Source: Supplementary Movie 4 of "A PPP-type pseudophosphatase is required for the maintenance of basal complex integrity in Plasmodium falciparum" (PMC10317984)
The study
The authors examine the basal complex of the malaria parasite Plasmodium falciparum, a contractile ring at the leading edge of each forming daughter cell while dozens of daughters are made inside one parent (schizont) in a red blood cell. They lower the level of one protein, PfPPP8, with a system that blocks its translation when the drug anhydrotetracycline (ATc) is withdrawn, and ask what it does.

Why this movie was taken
It is the PfPPP8-deficient (ATc removed) half of a pair; Movie 3 is the PfPPP8-sufficient control, matched by initial mean ring diameter. The parasite is PfPPP8-smV5Tet; PfBLEB-HaloTag. Magenta is PfBLEB, a basal complex protein, labelled with a far-red HaloTag ligand; nothing else is described as labelled. It is a single-panel 3D rendering of live confocal stacks taken every 20 min; the printed clock runs from 00:00 to 06:40:00. There are more video frames than time points, so much of the playback may be repeated or interpolated. Scale bar 1.5 µm.

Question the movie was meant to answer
How do the shape, size and arrangement of the PfBLEB-labelled basal complex change over time in a parasite depleted of PfPPP8?

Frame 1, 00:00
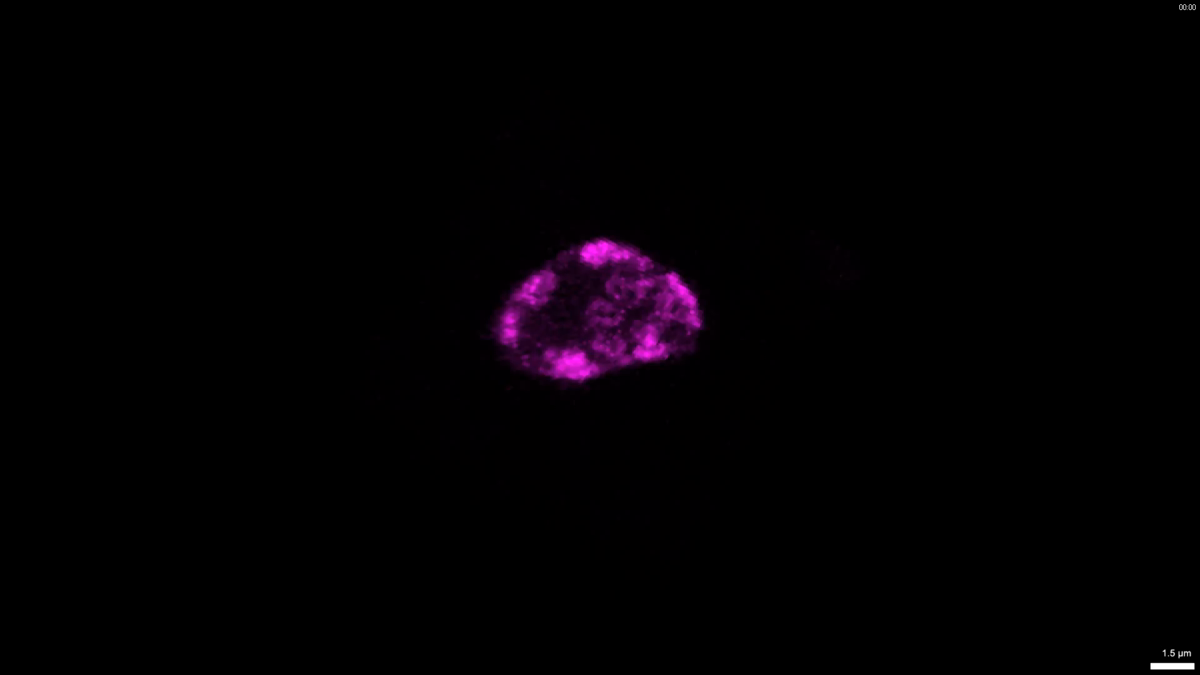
A schizont inside a red blood cell is building its daughter merozoites by segmentation: each daughter is assembled around one nucleus from its apical end, as the inner membrane complex and plasma membrane extend toward the future basal end. The basal complex rides the leading edge of that growth. In normal parasites, its ring first widens as the daughter lengthens, then narrows and helps pinch the daughter from the shared cytoplasm and residual body. PfBLEB reports this ring; nuclei, membranes and PfPPP8 are unlabelled here. With ATc withdrawn, PfPPP8 translation is blocked, so the movie asks whether rings lacking it still form evenly, stay separate, expand and close on schedule.

At the start, this schizont, about 7 by 5 µm, already has many basal complexes, so daughter formation is under way. PfBLEB forms small, roughly circular outlines about 1 µm across where rings probably face us, and brighter patches around the periphery, where rings are likely seen edge-on or overlapping in the rendering. The outlines look grainy and uneven, and some neighbours are hard to separate. That could be early disorder from PfPPP8 loss, but limited resolution and crowding could produce it too, so one frame cannot establish a defect. The rings' later behaviour will be more telling.

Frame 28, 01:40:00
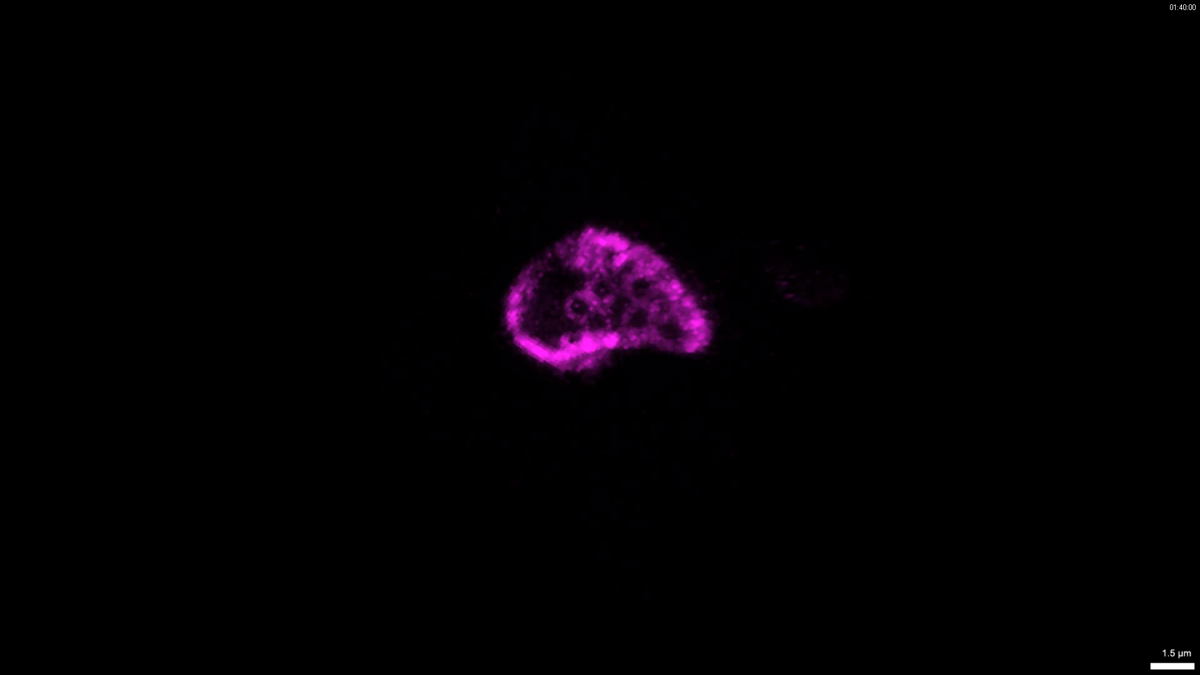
The basal complexes stay assembled as PfBLEB rings over this interval, and more of them come into view as closed outlines of mixed size. By 25 minutes one ring in the middle of the schizont has become clear and oblong, about 1.3 by 0.8 µm, and at 50 minutes several rounder rings sit around it. By 75 minutes the central outline is beaded and irregular. At 1:40 the interior instead shows several smaller rings, roughly 0.8 µm across and some sharing a border with a neighbour.

This is neither clearly uneven expansion nor coordinated contraction: the schizont changes shape and may rotate, so with 25 minutes between clock steps I cannot match rings one to one. The oblong form could be a tilted circle, two touching rings, or a ring stretched unevenly because PfPPP8 loss upsets tension around it. PfBLEB has also become more continuous along the periphery, probably because edge-on rings crowd or overlap there, although fusion of neighbouring complexes remains possible.

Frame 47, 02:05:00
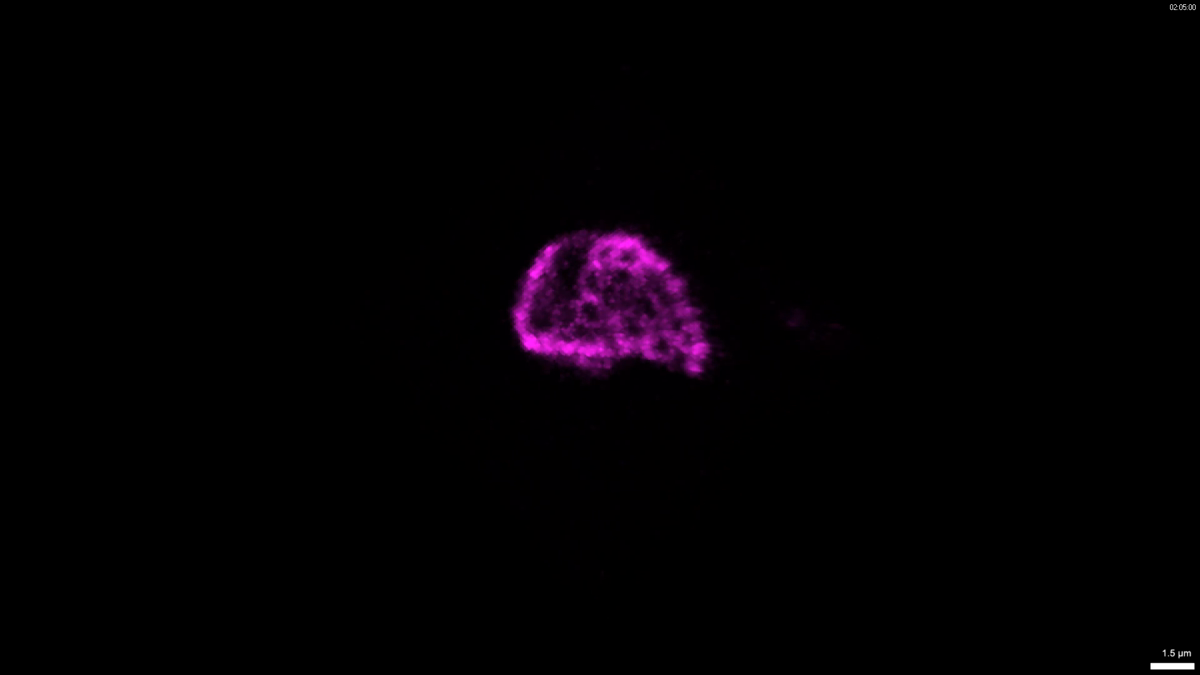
The PfBLEB-labelled complexes are rearranging without a shared expansion or closure. The cluster of small interior rings clear at 1:40 has given way to a grainy meshwork. One ring about 0.7 µm across stays distinct near the centre, others sit near the top of the schizont and at its lower tip, and a curved band now separates the crowded region from a darker, ring-poor side. That band could be the joined edges of several complexes or one larger, irregular ring; the rendering does not separate these.

In normal segmentation, rings widen fairly synchronously as the daughters lengthen. Here small rings persist beside ill-defined outlines after two hours, which would fit uneven growth or poor separation when PfPPP8 is low, though tilt and overlap could mimic it. The peripheral PfBLEB has become thinner and, at the lower tip, more beaded, which slightly favours crowding over lasting fusion there. The whole change falls in one 25-minute step, so its course is unseen.

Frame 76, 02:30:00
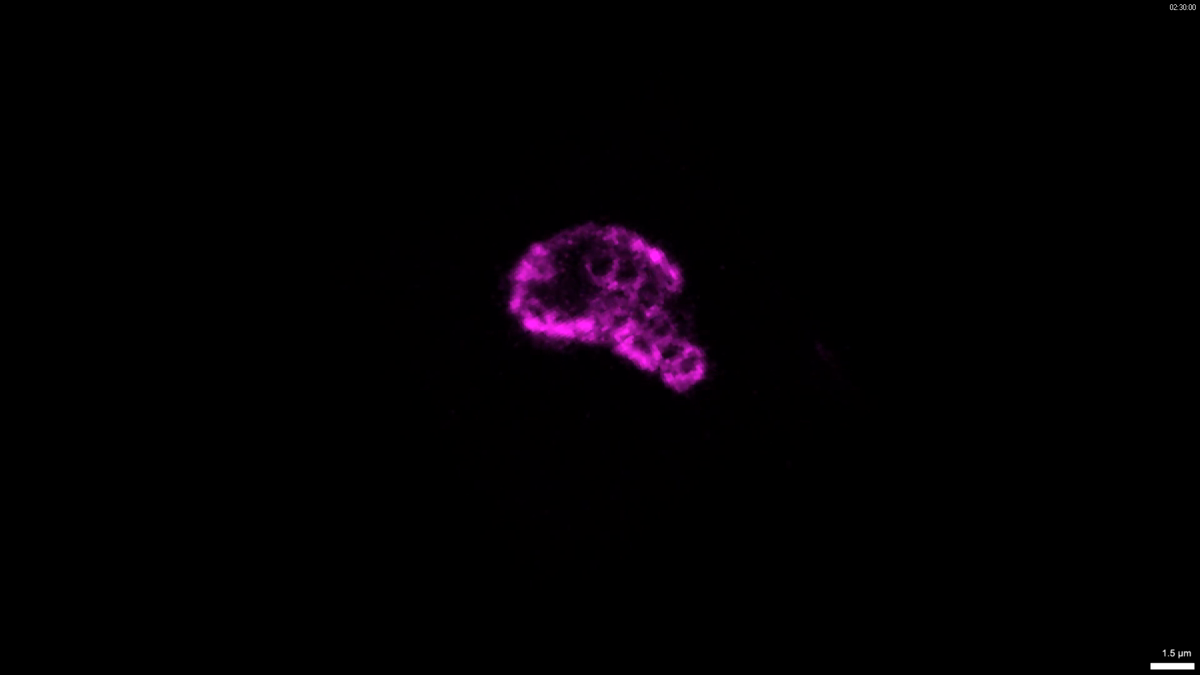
The basal complexes still stand as open rings, and the schizont is now drawing a group of them into a lobe. Four or more PfBLEB outlines, about 0.8 to 1 µm across, lie side by side through the interior. Others run out along a lower extension roughly 1.5 µm wide, which ends in a bright outline enclosing two unequal gaps, perhaps two touching rings or one divided by uneven PfBLEB. Some rings share borders, which fits poor separation without PfPPP8, but overlap could look the same.

The return of clear rings corrects my reading of the 2:05 meshwork: it was probably mostly tilt and crowding, not lost ring structure. The rings show no shared closure, and any slight widening is uncertain because I cannot match them individually. The enlarged ring-poor interior probably holds unpartitioned cytoplasm or the digestive vacuole. The lobe may reflect daughters growing outward or the whole schizont deforming; without a membrane label, it is not evidence of a merozoite pinching off or of egress.

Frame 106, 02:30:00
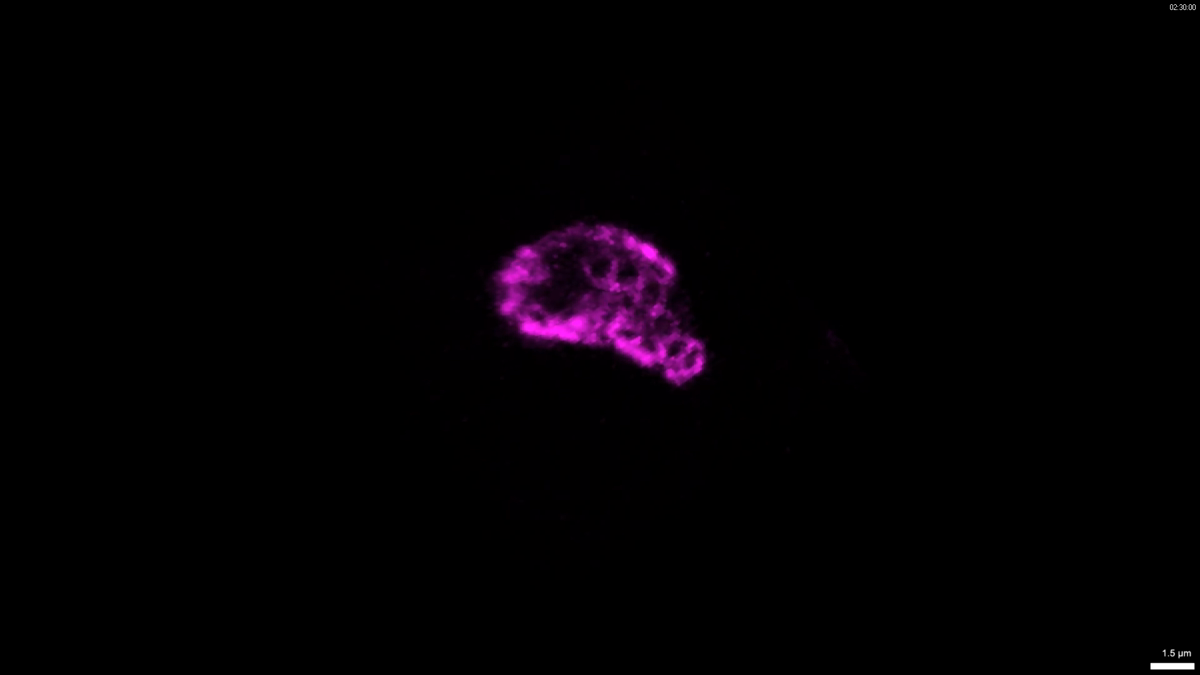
The basal complexes have not moved on biologically: the clock stays at 2:30, and the smooth, partly reversing change in outline fits the same stack being tilted. None of it should be read as the schizont stretching or its rings constricting.

The tilt does give some depth information. Two neighbouring PfBLEB rings near the ring-poor region keep open centres and a common border from each angle, so they are probably adjacent rather than overlapping by chance in one view. At the tip of the lobe, the bar between the two gaps also persists, favouring closely touching complexes, though a small tilt cannot exclude a single divided ring. Whether low PfPPP8 causes this contact remains a guess.

The peripheral PfBLEB opposite the lobe broadens into streaks, consistent with edge-on rings extending in depth, exaggerated by poorer axial resolution. The ring-poor interior stays dark, so it is probably a real space between complexes.

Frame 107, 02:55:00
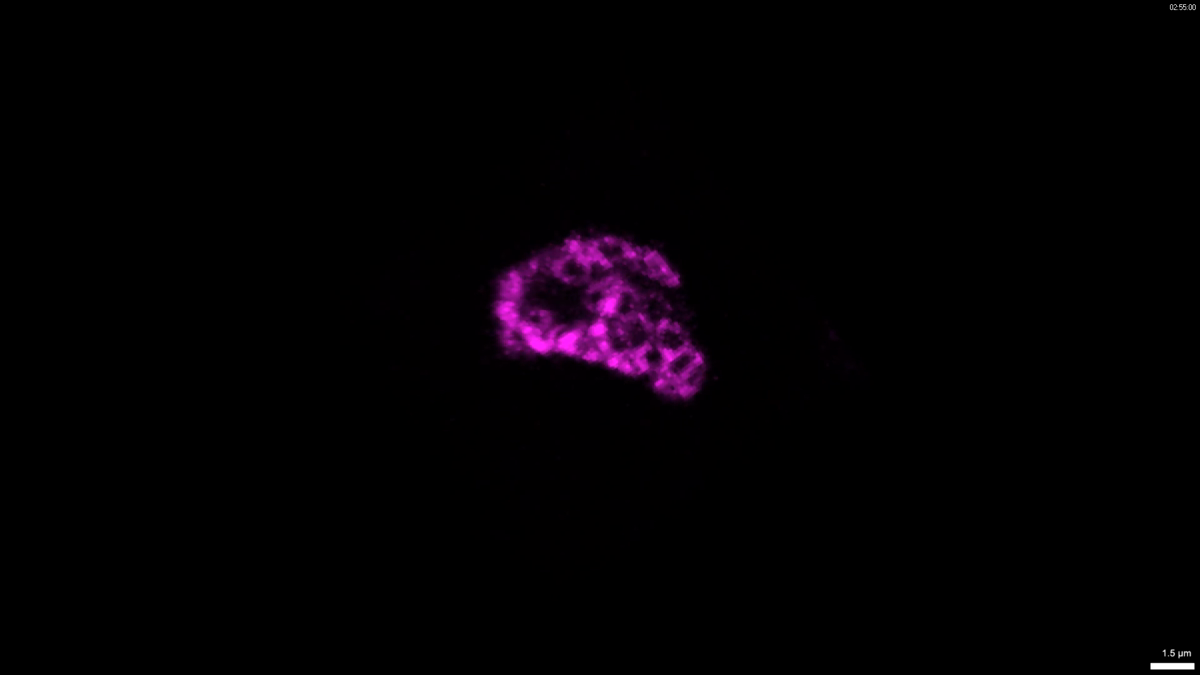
The basal complexes remain open and of mixed size, with no shared move toward closure. Near the base of the lobe, PfBLEB now traces a wide, irregular outline about 1.5 µm across, with specks inside it. Rings of roughly 1 µm lie beside it and across the ring-poor region, and a smaller one of about 0.7 µm sits near the opposite periphery. The wide outline could be one over-expanded complex, or several whose shared borders have thinned or joined. Either would fit poor control of ring size or separation without PfPPP8, but rings stacked in depth remain possible, so a real increase in inequality since 2:30 is not established.

PfBLEB has also gathered into bright foci between the openings, and the continuous lower band has broken into clumps. These probably mark ring contacts or edge-on segments rather than constricted rings, since neighbouring openings persist.

The lobe has broadened without separating, which favours a deforming or turning schizont over a daughter pinching off. Its tip still holds a narrow, elongated opening, although I cannot match that ring with certainty across the 25-minute gap.

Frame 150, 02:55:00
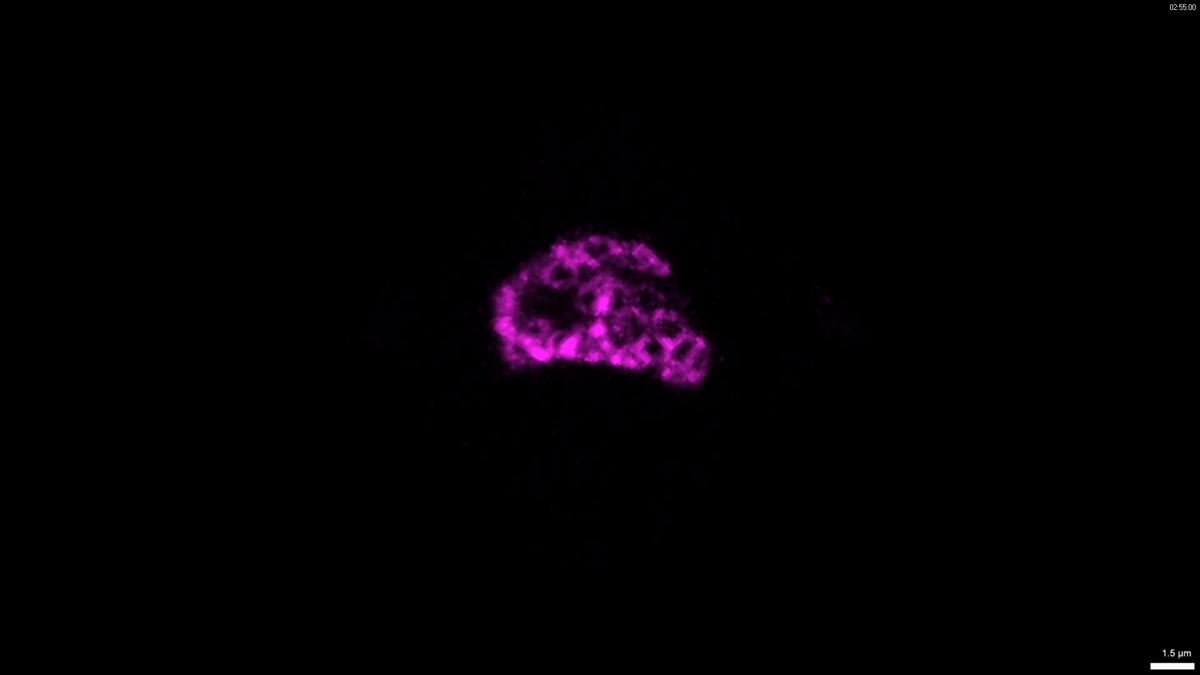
The basal complexes have not advanced, because the clock still reads 2:55 and the gradual shift in outline fits this one stack being tilted. The apparent flattening of the schizont and lifting of its lobe are therefore not contraction.

The rings beside the ring-poor space and the elongated one at the lobe tip stay open as the view turns, so these complexes really have not closed. The wide PfBLEB outline near the lobe base holds up less well: its border grows harder to trace and its interior stays speckled. That weakens my suggestion of a single over-expanded ring and favours several complexes at different depths, although fusion remains possible.

The bright foci beside the ring-poor space persist, so PfBLEB is probably dense there, perhaps where neighbouring rings meet. Whether PfPPP8 loss causes this crowding cannot be judged from one time point.

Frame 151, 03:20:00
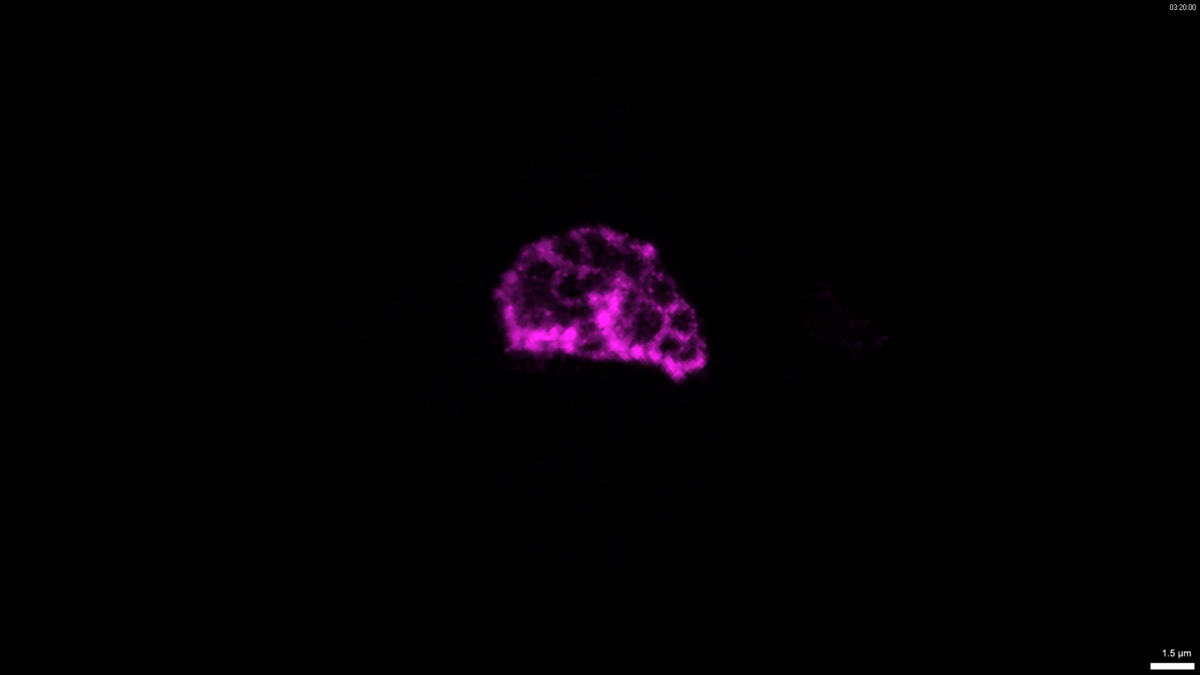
The basal complexes are still open, and more of them have wide, thin-walled outlines, so the schizont has not reached a shared closure step at 3:20. Near the lobe base, PfBLEB now borders a dark centre with an outline about 1.6 µm across. This revives the possibility of one over-expanded complex, which I had marked down at 2:55, although joined neighbours would look similar. Smaller rings, about 0.8 to 1.1 µm, sit beside it toward the lobe tip and share thin borders like a honeycomb. That spread of sizes fits rings widening unevenly without PfPPP8, but some spread could come from tilt.

A ring of about 1.2 µm now lies at the edge of what I called a ring-poor space, so that region is not a fixed empty compartment; the schizont has probably turned or its complexes shifted. PfBLEB has also merged into a thick central column and a denser lower band, perhaps where rings crowd or join, without evidence of constriction.

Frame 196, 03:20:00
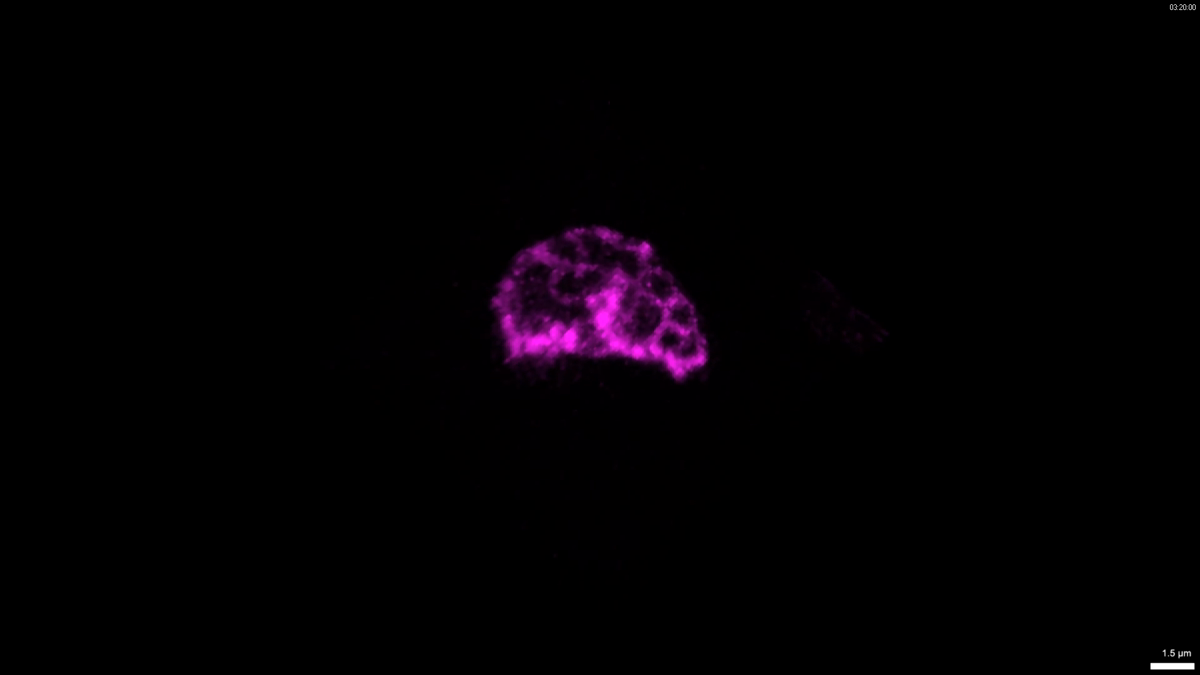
The basal complexes have not moved on: the clock still reads 3:20, and the slight flattening of the schizont fits this one stack being tilted, so it is not contraction.

The wide outline near the lobe base holds up better than its counterpart at 2:55. PfBLEB still borders a dark centre on the side facing the lobe tip, and the small neighbouring rings keep their openings and shared thin walls. That supports a real range of ring sizes, as expected if complexes widen unevenly without PfPPP8. On its other side, haze from the central column spreads into the opening, so the column probably extends in depth as a wall of PfBLEB, and I still cannot tell one over-expanded ring from joined neighbours.

The lower band now resolves partly into separate bright clumps, which weakens my suggestion that complexes have joined there and favours crowded, edge-on segments. The ring beside the column looks flatter but stays open, so it has not closed.

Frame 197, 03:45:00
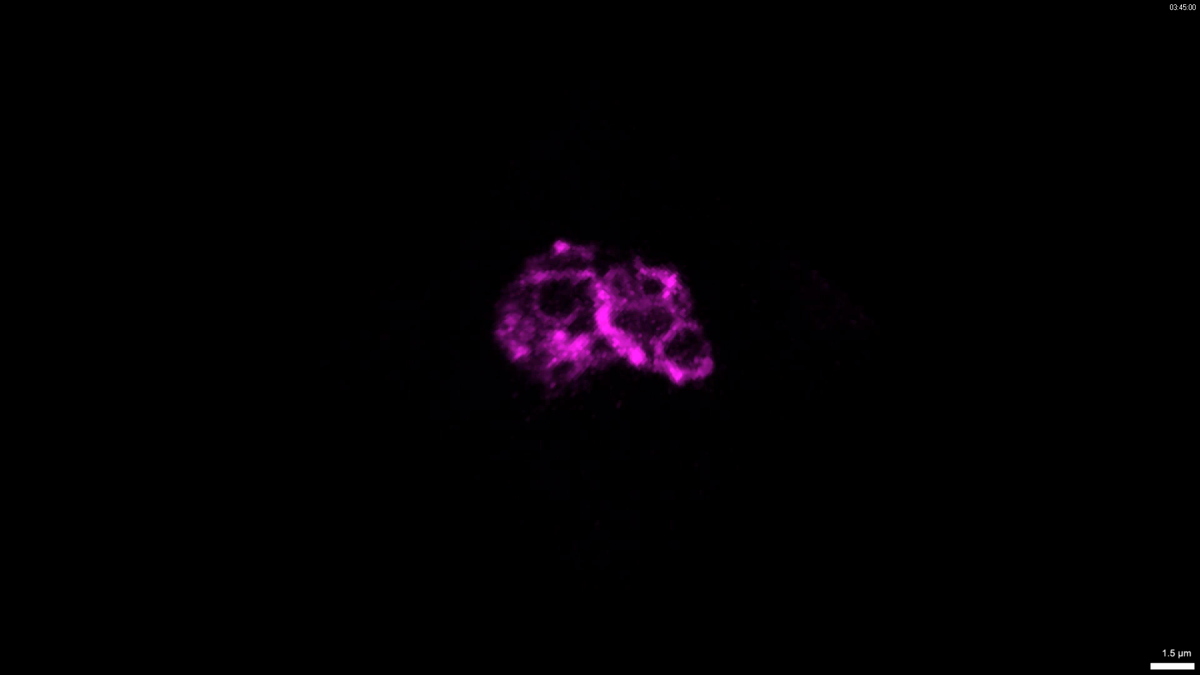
The schizont now shows fewer basal complex outlines, and the small honeycomb rings have given way to a few large ones, with no move toward closure. At the lobe tip, one rounded PfBLEB ring about 1.5 µm across stands clear. Beside it is an oblong opening of roughly 2 by 1.2 µm, and a ring of about 1.5 µm lies in the other half of the schizont. A ring near 1 µm persists next to the lobe, so sizes remain unequal. The largest outlines are no wider than those at 3:20, so what has changed is their number more than their maximum size.

The tip ring could be one complex that expanded, or neighbours whose shared walls were lost; the 25-minute gap and possible turning leave both open. Either would fit poorly controlled rings without PfPPP8.

The hazy central column has resolved into a curved PfBLEB band about 3 µm long, supporting the idea of a wall between complexes, perhaps rings pressed together edge-on. Shallow indentations at its ends suggest a two-part schizont, but no daughter has visibly separated. The lower dense band has loosened into clumps with a small gap below, again favouring crowding there over lasting fusion.

